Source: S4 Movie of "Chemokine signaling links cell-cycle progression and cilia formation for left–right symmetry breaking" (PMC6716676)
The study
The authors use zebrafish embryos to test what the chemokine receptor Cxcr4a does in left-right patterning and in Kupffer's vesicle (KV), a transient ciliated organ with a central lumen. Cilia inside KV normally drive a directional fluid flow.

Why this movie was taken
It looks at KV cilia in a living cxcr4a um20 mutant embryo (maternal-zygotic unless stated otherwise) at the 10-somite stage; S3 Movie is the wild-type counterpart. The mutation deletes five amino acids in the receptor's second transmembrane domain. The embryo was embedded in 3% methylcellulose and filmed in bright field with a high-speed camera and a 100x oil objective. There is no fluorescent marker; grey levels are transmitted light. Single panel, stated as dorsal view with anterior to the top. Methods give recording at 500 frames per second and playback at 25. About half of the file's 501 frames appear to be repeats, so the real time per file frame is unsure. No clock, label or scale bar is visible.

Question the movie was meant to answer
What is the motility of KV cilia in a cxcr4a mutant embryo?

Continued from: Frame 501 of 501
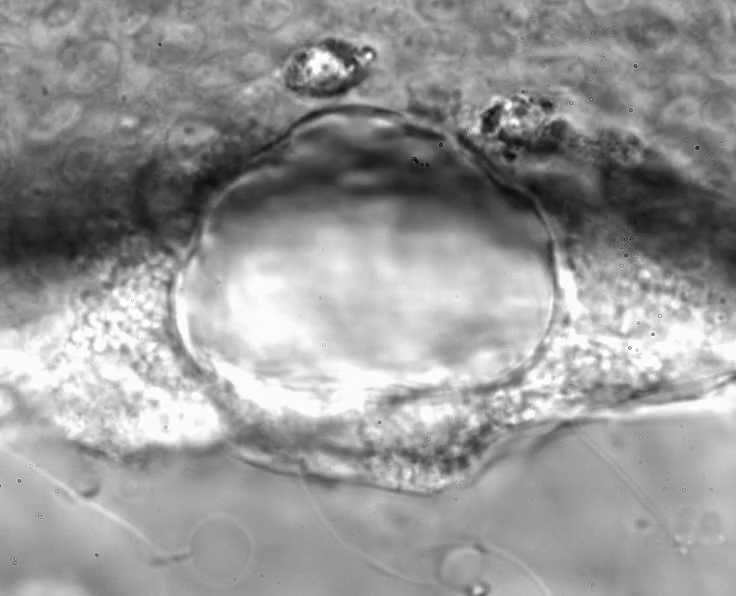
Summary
Kupffer's vesicle works as a small pump. In zebrafish generally, its epithelium inflates a lumen by ion and water transport, and dynein bends the apical cilia so that their tilted rotation drives leftward flow. In this cxcr4a mutant, the vesicle was a closed, inflated lumen in frame 1 and kept its form through frame 501. The cilia take a new position in each file frame once they are resolved, so the file frames are not repeats and the record lasts about 1 s at the stated 500 frames per second.

The first seven or so file frames are near-copies and report nothing about motion. From about frames 15–21, cilia can be followed. One beside the left lateral wall carries its tip posteriorly through the lumen and returns along the wall, one turn per 16 file frames, or about 31 Hz, to the end. At least five sites along the right wall beat at about 38–46 Hz. One of these is irregular: it makes short strokes around frames 60–80 and 403–428 and shows little movement between about frames 455 and 477, while its neighbours keep time. The streak meeting the right wall stays fixed and is probably epithelial relief.

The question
KV cilia in this cxcr4a mutant are motile. At least six beat in or near the focal plane, on both lateral walls, and weaker rhythmic flicker within the lumen suggests several more above or below it. Their 31–46 Hz range spans the 37–40 Hz averages reported for wild-type KV at slightly younger stages [PMC5608511]. The strokes are faint in single frames and emerge against the unchanging background. In the wild-type S3 Movie, analysed in the same way, about twenty sites beat at about 46–60 Hz if the recording rate is the same. With one embryo of each kind, and focus and temperature not matched, that gap does not establish slower or fewer cilia. Immotile cilia cannot be counted in bright field, and this movie shows no flow.

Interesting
1. Beating persists, yet in the companion bead movies the few beads inside a mutant lumen (S2) barely leave their places, whereas wild-type beads (S1) travel across it. If cilia beat similarly in those embryos, weak flow would point to their number, length, tilt or placement; strong flow has been reported to need at least 30 motile cilia and an anterior-dorsal cluster [PMC5608511]. Different embryos were used and some beads may be stuck, so confidence is moderate. Acetylated-tubulin staining with counts by region, and bead tracking and high-speed imaging in the same embryo, would test it.

2. A small structure sweeps at about 13 Hz just outside the anterior wall, beside one of two refractile bodies. It could be a slow cilium on a forerunner cell left outside the lumen, or on a fold of the lining; the bodies could also be dying cells or debris. The movement is clear, its identity is not. A sox17 reporter with a cilium label and cleaved-caspase staining would distinguish these, and sibling counts would show whether it depends on genotype.

3. One right-wall cilium beats unevenly while its neighbours do not. Its orbit may leave the focal plane, or its stroke may vary. Labelled cilia imaged at several depths, in mutants and siblings, would show which, and whether it is commoner without Cxcr4a.

